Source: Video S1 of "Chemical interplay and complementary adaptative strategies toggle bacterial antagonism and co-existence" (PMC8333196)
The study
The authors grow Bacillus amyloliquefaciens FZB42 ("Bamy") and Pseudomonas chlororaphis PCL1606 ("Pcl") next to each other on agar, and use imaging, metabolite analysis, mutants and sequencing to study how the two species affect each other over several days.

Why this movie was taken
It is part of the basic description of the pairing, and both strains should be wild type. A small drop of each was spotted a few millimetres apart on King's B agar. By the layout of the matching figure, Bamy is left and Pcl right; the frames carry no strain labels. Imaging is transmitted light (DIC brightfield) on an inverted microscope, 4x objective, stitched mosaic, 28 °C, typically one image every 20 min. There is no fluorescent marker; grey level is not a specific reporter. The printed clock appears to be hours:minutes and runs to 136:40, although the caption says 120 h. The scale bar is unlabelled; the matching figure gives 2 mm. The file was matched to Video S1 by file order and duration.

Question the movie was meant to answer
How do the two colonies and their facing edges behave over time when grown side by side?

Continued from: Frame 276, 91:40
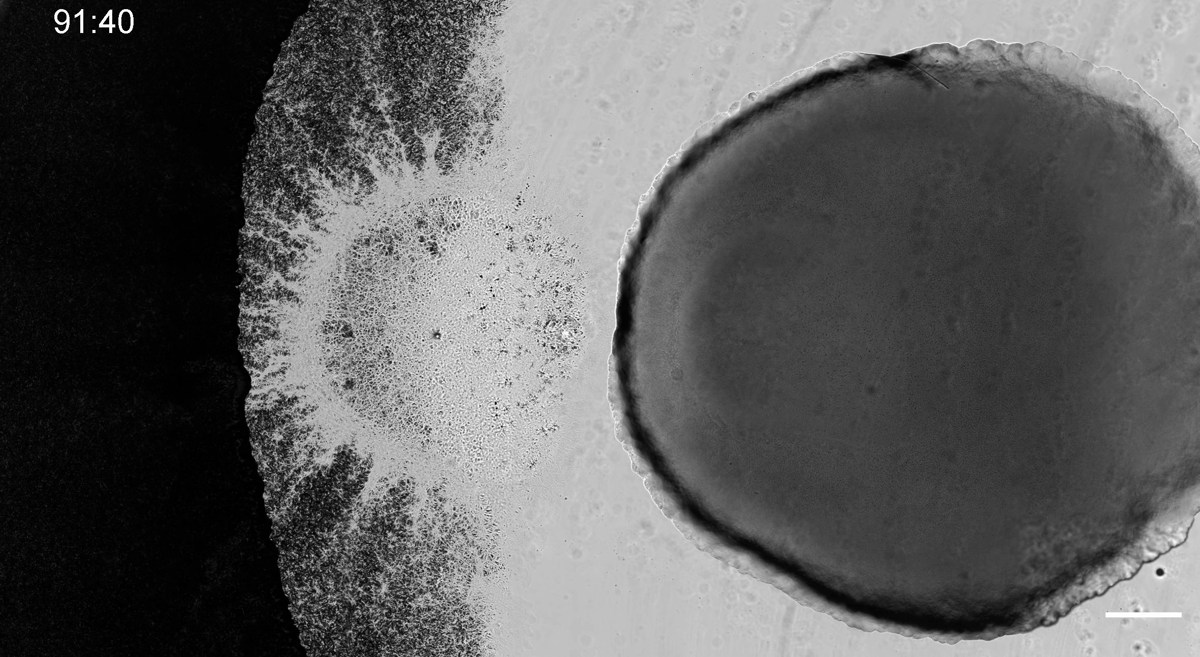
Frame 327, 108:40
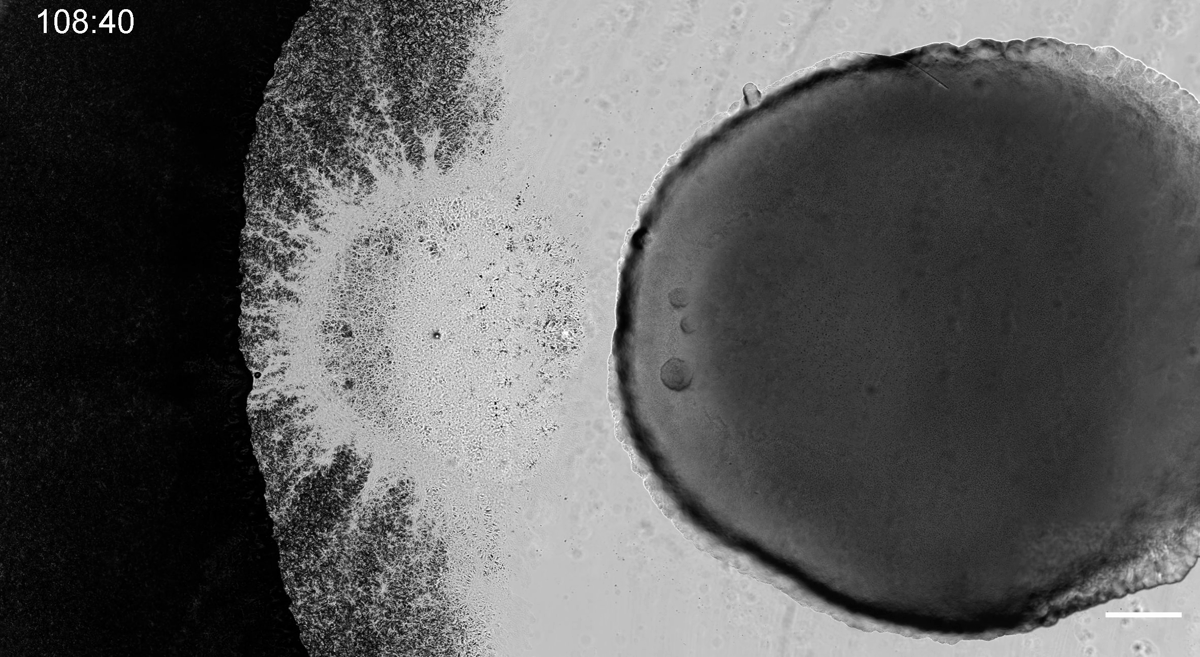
Both populations now produce discrete foci of growth on restrained or damaged ground. In Pcl, the round spot just behind the facing rim widens steadily to roughly 0.8 mm, and two smaller ones follow by about 95 to 100 h. From about 100 h a dark focus thickens on the facing rim itself, and the spot in the flank fringe pushes out as a small lobe. Their staggered starts and circular expansion suggest clones founded by single cells or small groups. They are probably papillae of Pcl variants that outgrow starved or inhibited neighbours; in pseudomonads, spontaneous Gac regulatory mutants are a frequent kind of variant (PMC5924801). Contaminants or Bamy survivors cannot be excluded without genotyping.

Bamy also shows local regrowth. The speck just inside the arc, about 9.5 mm from Pcl, grows into a compact, opaque dot nearly 0.2 mm across while remnants around it fade. It is probably a colony from a resistant variant, a germinated spore or a protected survivor.

Elsewhere the clearing continues. The second front crosses nearly 0.8 mm more of the founding colony and, after about 103 h, is moving through both flanks. Pcl keeps thickening toward its far side, its thin margin creeps about 0.3 to 0.5 mm, and its original facing rim stays put.

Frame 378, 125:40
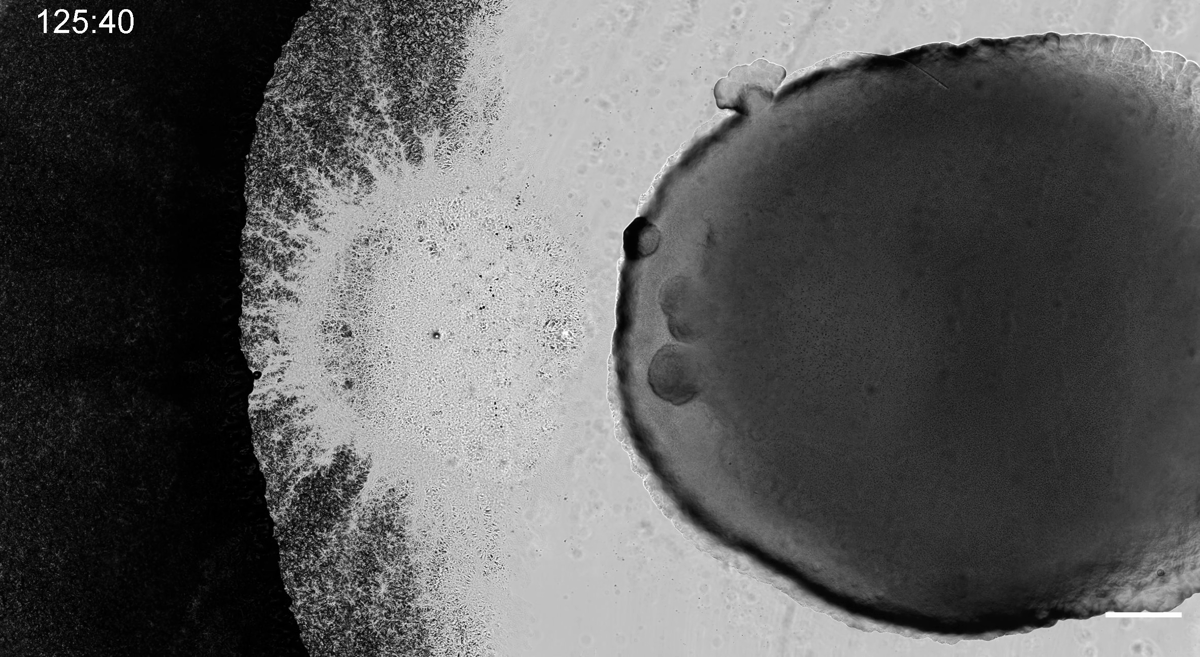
Clones in both populations keep expanding while their parents hold still, which strengthens the idea that they escaped local restraint. In Pcl, the largest spot widens from about 0.8 to 1.4 mm, and the two smaller ones touch by about 121 h. The rim focus reaches nearly 1 mm and begins to bulge about 0.3 mm past the parental edge. A faint further focus appears in the denser layer behind the rim from about 121 h.

The flank lobe changes most: after slow growth to about 114 h, it fans through a narrow neck onto bare agar, reaching nearly 2 mm across. Its thin, translucent form suggests cells that spread rather than stack, probably a variant with altered motility, surfactant or matrix. In *P. chlororaphis*, the Gac system restrains motility (PMC4574860), so its loss is one candidate. Because the lobe grows where neighbouring Pcl does not, that agar can still support growth; tolerance of an inhibitor or better nutrient use could explain this.

Inside the cleared zone, Bamy's first focus enlarges to about 0.25 mm and joins the arc by about 118 h. Two more dense foci emerge nearby from about 117 to 121 h. These fit rare resistant or surviving Bamy cells.

The second front meanwhile passes another 0.7 to 0.8 mm through the founding colony, and parallel fronts thin both flanks. Even Pcl's clones have not visibly invaded the cleared zone.

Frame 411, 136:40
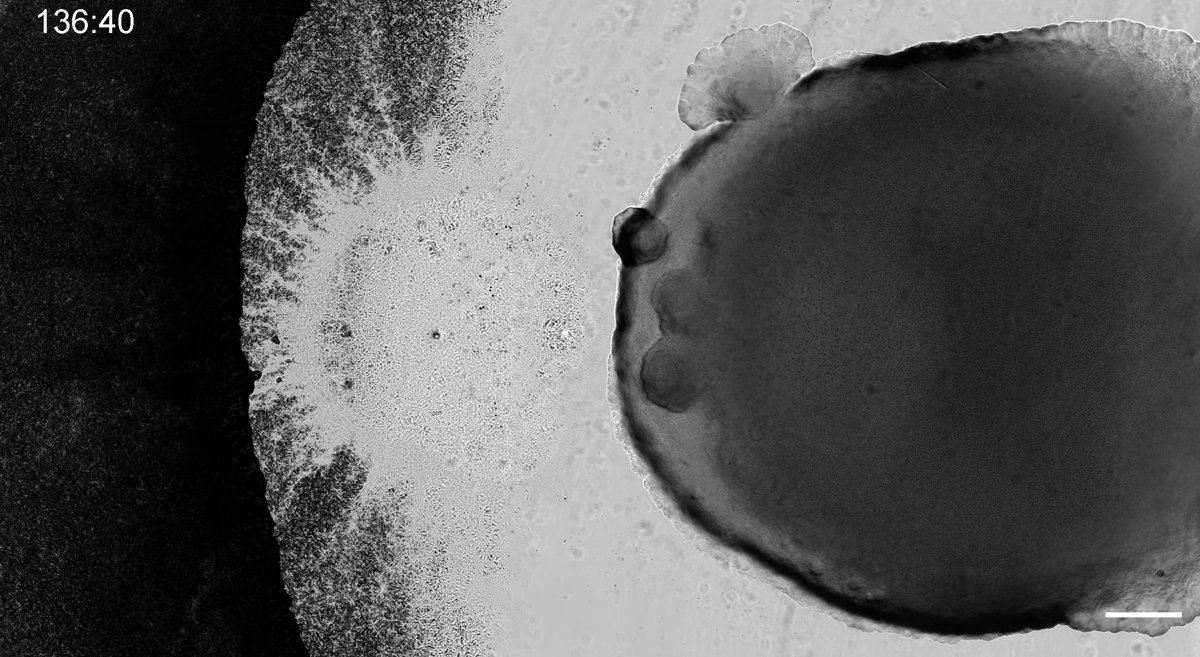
Escaping clones now drive most new growth, while the original facing rim stays put. Pcl's flank lobe advances about 1 mm, or 0.1 mm/h, and widens from nearly 2 to 3.5 mm. Its base darkens behind a thin, scalloped front, as expected if cells spread first and stack later. That sustained advance strengthens the case for a heritable change, and shows again that nearby agar can support growth.

The rim focus grows from about 1 to 1.5 mm and now bulges roughly 0.5 to 0.7 mm past the original parental edge toward Bamy, so escape also occurs on the facing side. It has not reached Bamy's dense remnants. The spots behind the rim enlarge more slowly, perhaps because surrounding Pcl has already used local nutrients.

Bamy's foci inside the arc also keep growing: two are now dense grains roughly 0.2 mm across, well separated from the arc, while the first remains fused with it. The arc itself has barely crept forward. Around these survivors the second front continues, clearing almost all of the founding colony except a narrow strip on its far side and thinning both flanks.

The movie thus ends with the main colonies in a standoff, but with slow clearing and clonal escape still under way. Whether inhibition, starvation or both maintain it needs mutants and chemistry.

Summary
Two colonies, presumably Bamy (left) and Pcl (right), grow on shared agar and appear to change each other through diffusing compounds, nutrient depletion or both. Bamy grows first: by 07:40 it has piled into an opaque colony with a lobed, spreading front, while Pcl is still a thin layer. From about 09:40 Bamy's facing edge stalls while a thin film, probably sliding with surfactin, races away from Pcl. Clearing enters Bamy's opaque margin from about 14 h, crosses most of the founding colony by 42:20 and spreads to about 10 mm from Pcl by 57:40 to 67 h. There a sharp arc forms, with dense Bamy beyond it, if the bar is 2 mm. From about 40 h a second, crisp front follows from Pcl's side and is still moving at the end. Lysis, dispersal and sporulation all remain possible. Pcl expands mainly away from Bamy, and its facing rim is nearly fixed after 42:20. From about 85 to 90 h discrete foci, probably variant clones, arise in Pcl; others, probably Bamy, grow inside the cleared zone.

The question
The movie answers the descriptive question clearly, but the mechanism only partly. The facing edges approach until about 09:40, then Bamy's stalls and loses dense biomass, while Pcl slows and forms a steep, dark rim. Pcl never invades Bamy's founding colony, whose dense remnants stay about 0.6 to 0.8 mm away. That interval is not bare agar, though: thin residue of Bamy's early fringe runs almost to Pcl's rim, which reaches the fringe's former outer limit. Frames at 07:40, 19:40 and 42:20 show the change from free growth to one-sided clearing; 91:40 and 136:40 show the standoff and the clones. Clearing starts while the dense colonies are well apart, so the effect needs no direct contact between them. In a companion movie apparently showing a Pcl mutant that has lost antagonism, Bamy's founding colony stays opaque and the colonies meet, which argues for a Pcl-dependent activity rather than Bamy's age alone. This movie alone cannot separate antimicrobials from starvation or iron competition, nor death from sporulation.

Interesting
1. *Late foci in both colonies.* Pcl forms round spots, a rim focus and a fan-shaped flank lobe; Bamy probably forms at least three small dense foci inside the arc from about 90 h onward. Clonal outgrowth is likely; Gac mutation in Pcl and resistance in Bamy are guesses. Test: pick, re-streak and sequence both, then re-pair them with the parents.

2. *Two clearing fronts and a stationary arc.* A diffuse first front runs at about 0.2 mm/h and stops at the arc; a sharp second one, curved around Pcl, slows to about 0.05 mm/h. They could be two compounds, or two stages of the same damage. The fronts and arc are clear; their causes, and any matrix defence at the arc, are guesses. Test: live/dead and matrix-gene reporters, matrix mutants, and imaging mass spectrometry across both positions over time.

3. *Uneven clearing.* The thin ring around the founding colony and radial channels clear, while clumps persist until the second front passes. Thickness, matrix or sporulation could protect cells. In *B. subtilis*, sporulation rises before contact with Pcl (PMC6478825). Test: a sporulation reporter, and heat-resistant counts from clumps, channels and both sides of the second front.

